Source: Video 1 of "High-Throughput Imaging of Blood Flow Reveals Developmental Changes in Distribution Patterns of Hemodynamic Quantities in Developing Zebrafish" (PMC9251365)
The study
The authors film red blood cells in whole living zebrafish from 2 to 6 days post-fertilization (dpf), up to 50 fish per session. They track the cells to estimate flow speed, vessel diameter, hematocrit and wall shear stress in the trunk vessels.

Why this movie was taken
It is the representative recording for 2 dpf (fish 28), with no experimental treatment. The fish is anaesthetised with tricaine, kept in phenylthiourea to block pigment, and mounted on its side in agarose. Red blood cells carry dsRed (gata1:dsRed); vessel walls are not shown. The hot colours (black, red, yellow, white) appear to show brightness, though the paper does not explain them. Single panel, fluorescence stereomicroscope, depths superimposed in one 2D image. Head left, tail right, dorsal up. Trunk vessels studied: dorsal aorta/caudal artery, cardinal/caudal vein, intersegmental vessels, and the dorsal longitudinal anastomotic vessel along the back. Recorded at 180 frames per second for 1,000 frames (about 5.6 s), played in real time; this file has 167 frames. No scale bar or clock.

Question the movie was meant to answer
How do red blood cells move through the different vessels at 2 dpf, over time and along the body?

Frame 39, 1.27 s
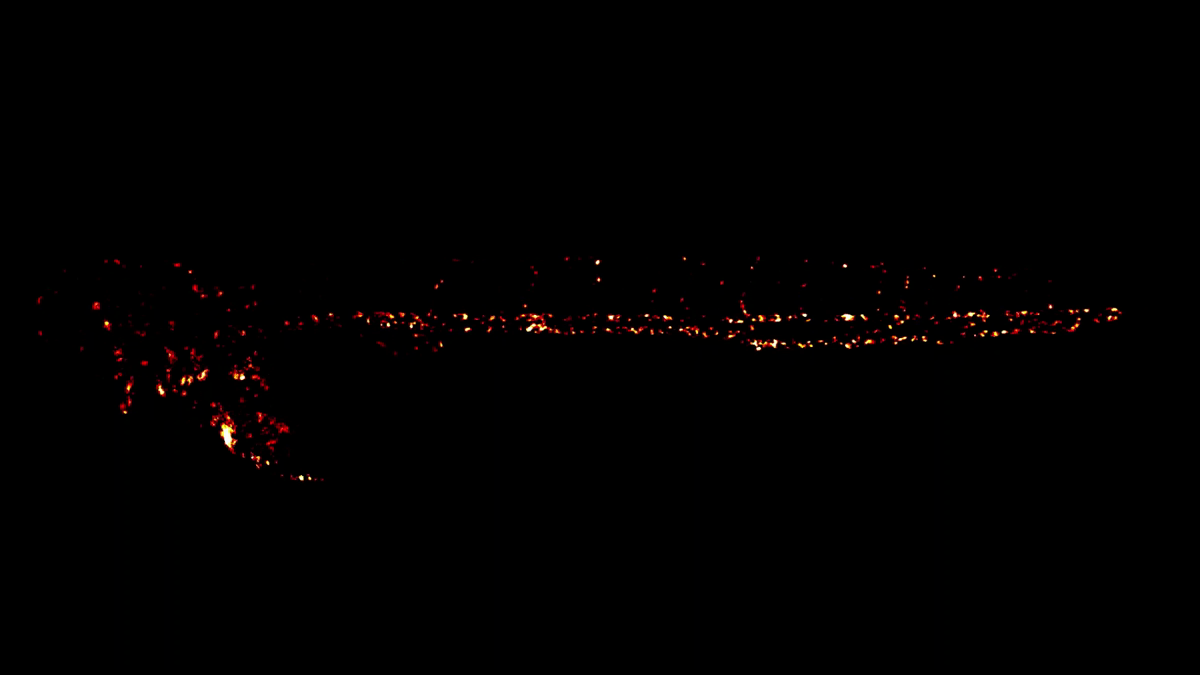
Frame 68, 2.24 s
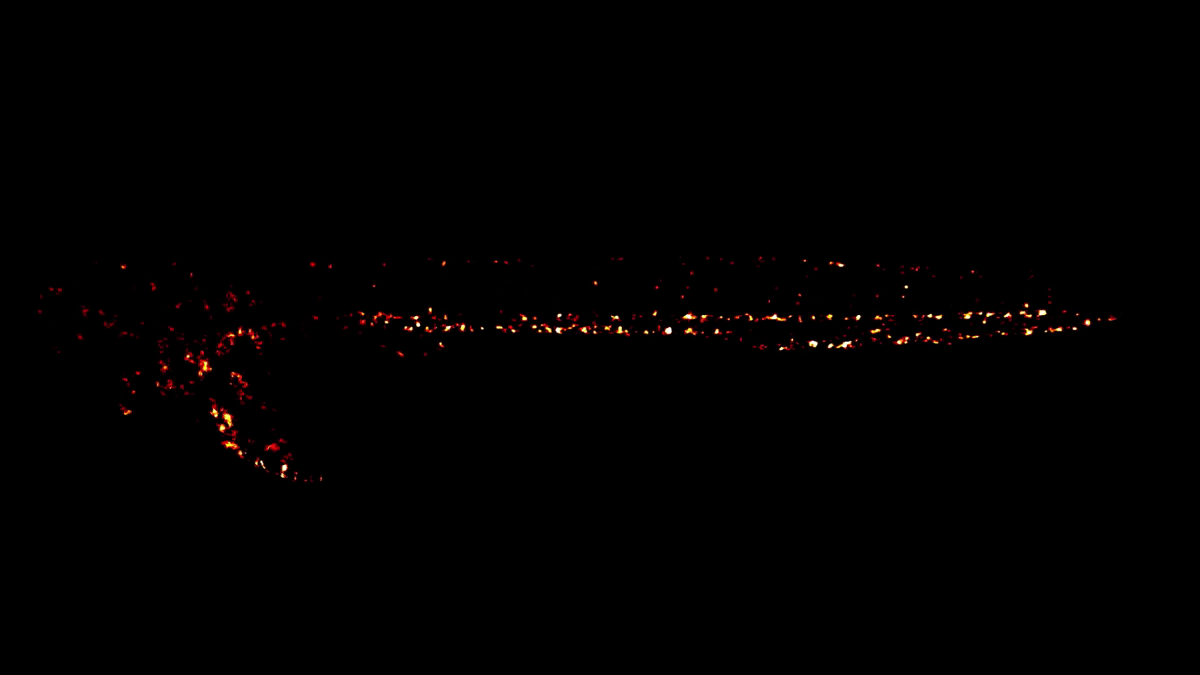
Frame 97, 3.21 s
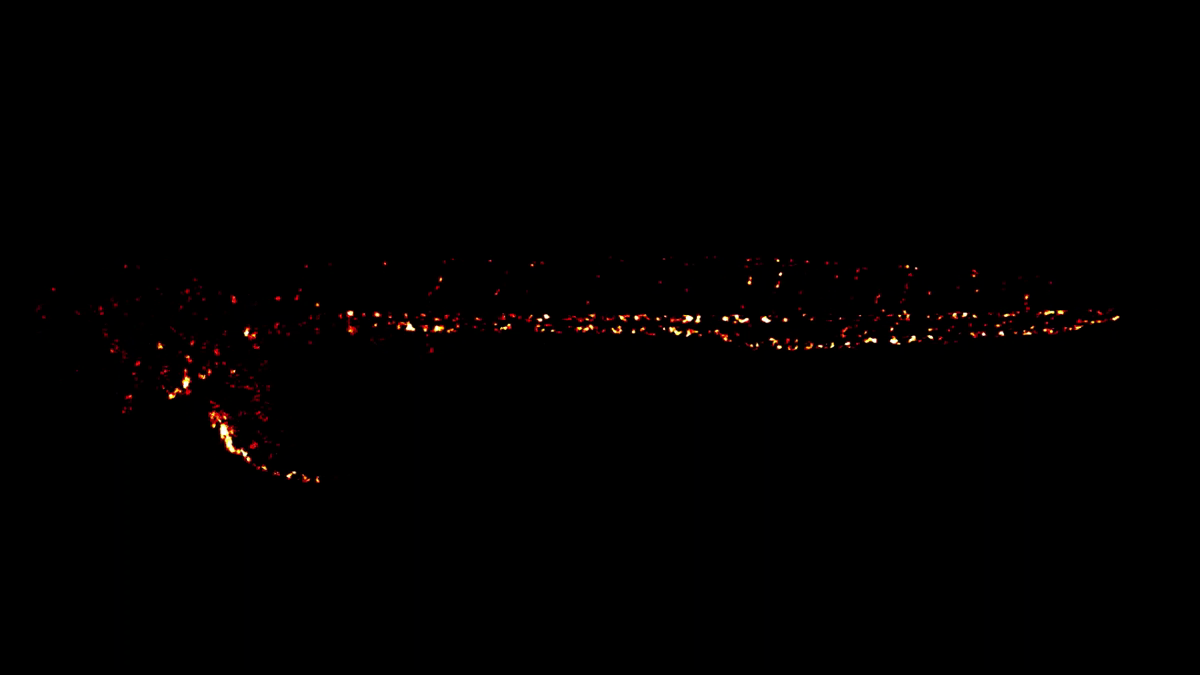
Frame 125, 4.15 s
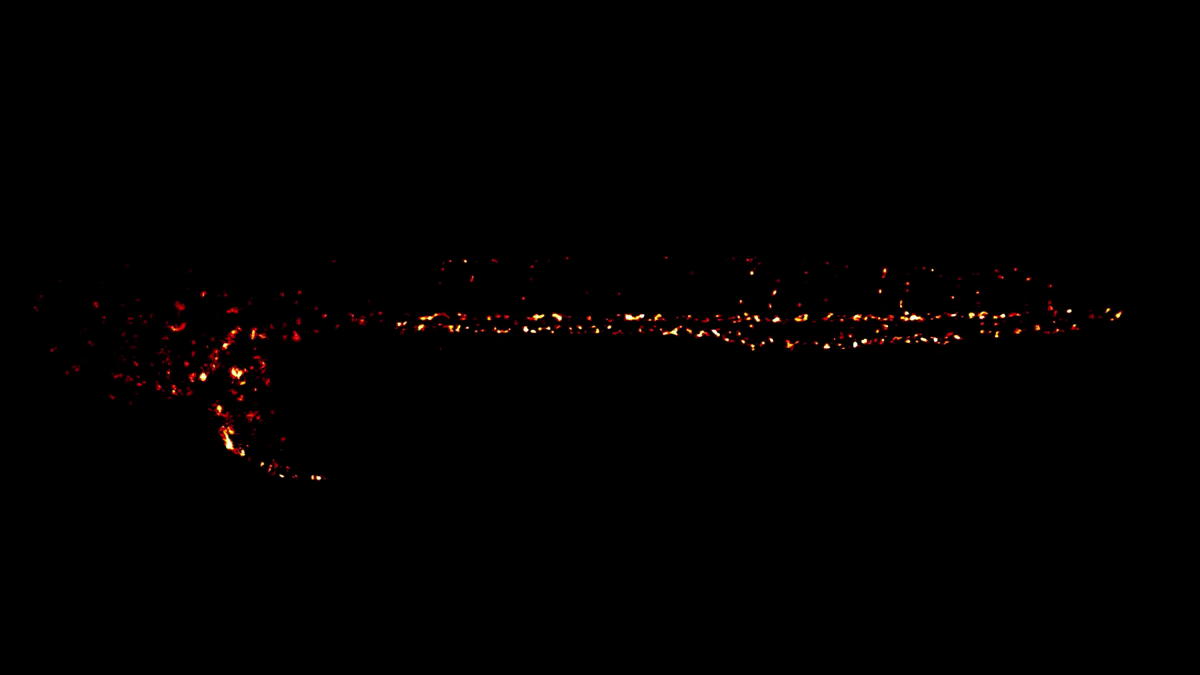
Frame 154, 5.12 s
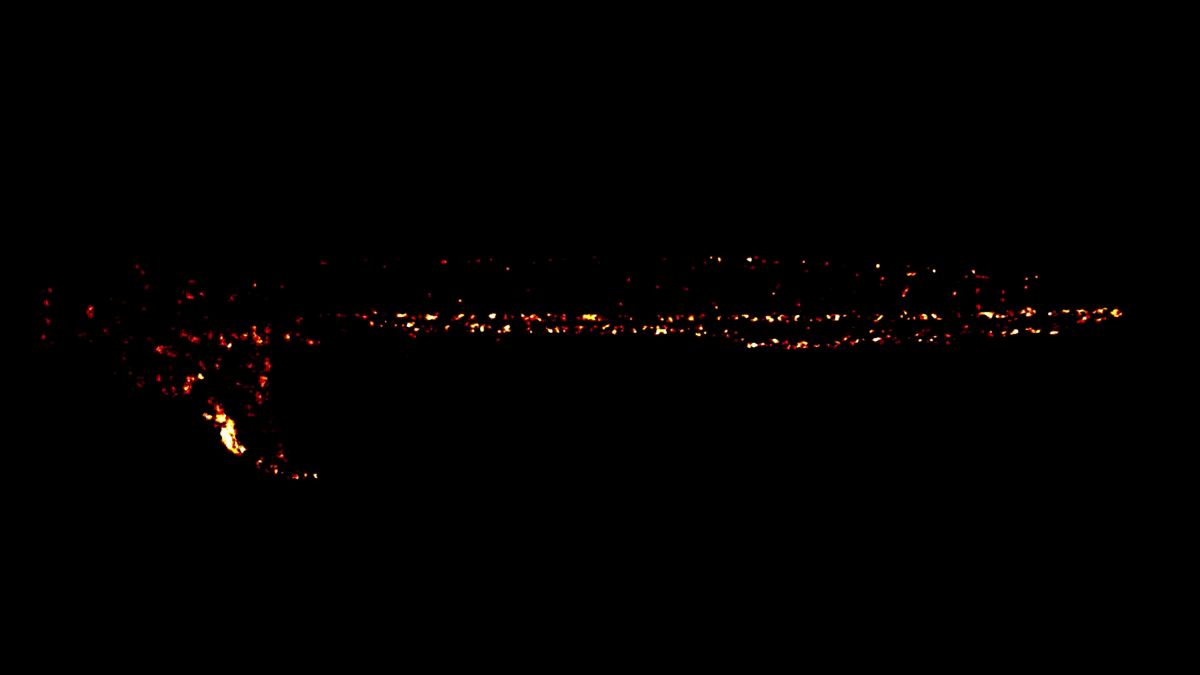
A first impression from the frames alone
Strong pulsing at the venous inlet contrasts with smooth flow in the trunk vein nearby: a possible venous buffer over the yolk. Cells repeatedly crowd the yolk-edge inlet while the ventricle fills (0.47, 1.40, 2.04, 3.01 and 4.91 s), then the stream thins as the atrium reloads (0.33, 2.84 and 4.11 s). My frame-by-frame notes nevertheless found the trunk vein near the heart to have the gentlest pulsation, stronger toward the tail. If atrial suction and blockage passed freely upstream, pulsation should rise toward the heart. Established knowledge: the common cardinal veins spread broadly over the yolk at this stage. Inference: this wide bed may act as a compliant reservoir, taking in steady venous flow while the atrium draws it intermittently. Large cross-section and merging of several veins could also smooth the motion without wall stretch.

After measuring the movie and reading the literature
Heart's suction pulse not seen in trunk vein
In one 2-day-old zebrafish, blood at the heart's inlet stops and starts with each beat while the measured part of the trunk vein flows far more evenly, carrying only a fading pulse that arrives round the tail; in one fish each at 4 and 5 days the trunk vein's pulse is instead strongest toward the heart.

Blood returning from the zebrafish trunk at 2 dpf flows headward in the cardinal vein, spreads down over the yolk, and enters the atrium along the yolk edge. The first reader saw crowding and thinning at this inlet but gentle flow in the trunk vein, and proposed a buffer over the yolk. Neither wall stretch nor a causal role of the wide yolk vein can be tested in these movies, which show only red cells.

The contrast itself is real in this one fish. At the inlet, cells rush toward the atrium as it fills, then stop or slip back; edge dsRed falls 2.7-fold as the atrium loads. Peak motion drops from about 16 to 1-3 px/frame over roughly 60-85 px. Cells on the yolk sheet upstream move down throughout the beat, though sheet brightness does vary with the beat.

In the trunk vein, pulsatility falls from 0.86 near the tail to 0.28 at the front station, and the peak mostly comes later headward, following the aortic pulse. This pulse has come round the tail from the artery. The gradient is ordinary damping and does not argue for a buffer. The argument for isolation is the lack of an evident atrial-phase pulse at the front. A hidden component of up to about 7% of mean is possible, and the vein ahead of x=380 could not be read.

The headward damping repeats in the 3 dpf fish, so in 2 of 2 fish at 2-3 dpf with the front in view; one of two tail-only 2 dpf fish agrees weakly, the other was unreadable. At 4 and 5 dpf, 2 of 2 fish show the reverse: pulse amplitude rises from near zero at the tail to 0.34-0.35 of the mean near the heart, and at 5 dpf leads the aorta by 0.16 beat instead of lagging by 0.28. Against a simple size argument, amplitudes at the matched station x=430 are similar at all ages (0.12-0.23); gradient and timing differ. Meanwhile the yolk sheet has become a short channel, a plausible cause, but flow also slows and there is one fish per age.

The source paper keeps peak speeds and discards the yolk region; I found no venous pulse analysis in its text or Figs 2, 3, 5, 9, with other figures unopened. Searches found no direct match; the nearest opened paper models pulsatile caudal venous flow. The decisive test is wall imaging with flow in several fish daily from 2 to 5 dpf, including fish whose yolk vein stays wide.

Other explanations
1. Arterial pulse fading round the tail loop, no buffer needed: explains the whole tail-to-head gradient (phase order), so that gradient is not evidence for a buffer. It does not explain the inlet storage or, by itself, the missing atrial pulse at the front. 90% as cause of the gradient.
2. Geometry without stretch (wide CCV, merging veins, flow swapping between them): not excluded; 50%.
3. Cancellation: at 2 dpf the arterial remnant (phase 0.61-0.65) is near opposite to atrial draw (0.25), so a weak atrial component may hide. Hand subtraction of the x=511 and x=415 harmonics leaves about 0.5 px/frame (7% of mean) at phase about 0.24; it may be simple damping. 30%.
4. Position: an atrial pulse confined ahead of x about 380 at 2 dpf would be missed; untested. 35%.
5. Brightness artefact: fast cells may look dimmer. The contrast also appears in displacement, and trunk-vein brightness does not follow speed, but the anterior aorta at x=400 did modulate 0.48 above its null (0.37), so part of the edge swing could be speed-related or due to cells turning into the line of sight. 15% that this makes most of the swing.

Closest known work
Nearest opened: PMC10721208 (passages), a zebrafish trunk model with pulsatile pressures imposed at both ends of the caudal artery and vein, giving pulsatile flow in both. Same: caudal venous flow pulses with the heart. Left as new: measured headward fading and timing of that pulse, its contrast with the atrial inlet, and the opposite pattern at 4-5 dpf.
PMC9251365 (opened; source): same recordings, peak speeds only.
Not opened, abstracts/openings only: PMC10485058 (chamber-like adult teleost sinus venosus); PMC2773122 (reversing flow between atrium and ventricle before valves); PMC2664803 (heartbeat regularity from caudal vessel flow). 
Ten searches found no direct match, but they cover openly licensed titles and abstracts only. Venous atrial waves and windkessel damping are textbook knowledge.

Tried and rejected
Trunk brightness as a flow measure: within shuffled null. Anterior PCV x<360 and duct at 2 dpf: aorta overlap or floor of lag range. Bootstrap a check gave no output; redone in a check. Automatic vessel finder mislabelled the 4 dpf reference aorta at x=390, so phase there is read against x=430, giving a vein lead of about 0.10 beat at x=350; the 3 dpf reference at x=380 is also poor, so its phase is read from a check. Video 6 tail vein incoherent; aortic peaks in Videos 6-7 hit the lag limit. Tail phases at 4-5 dpf are meaningless because amplitude is near zero.

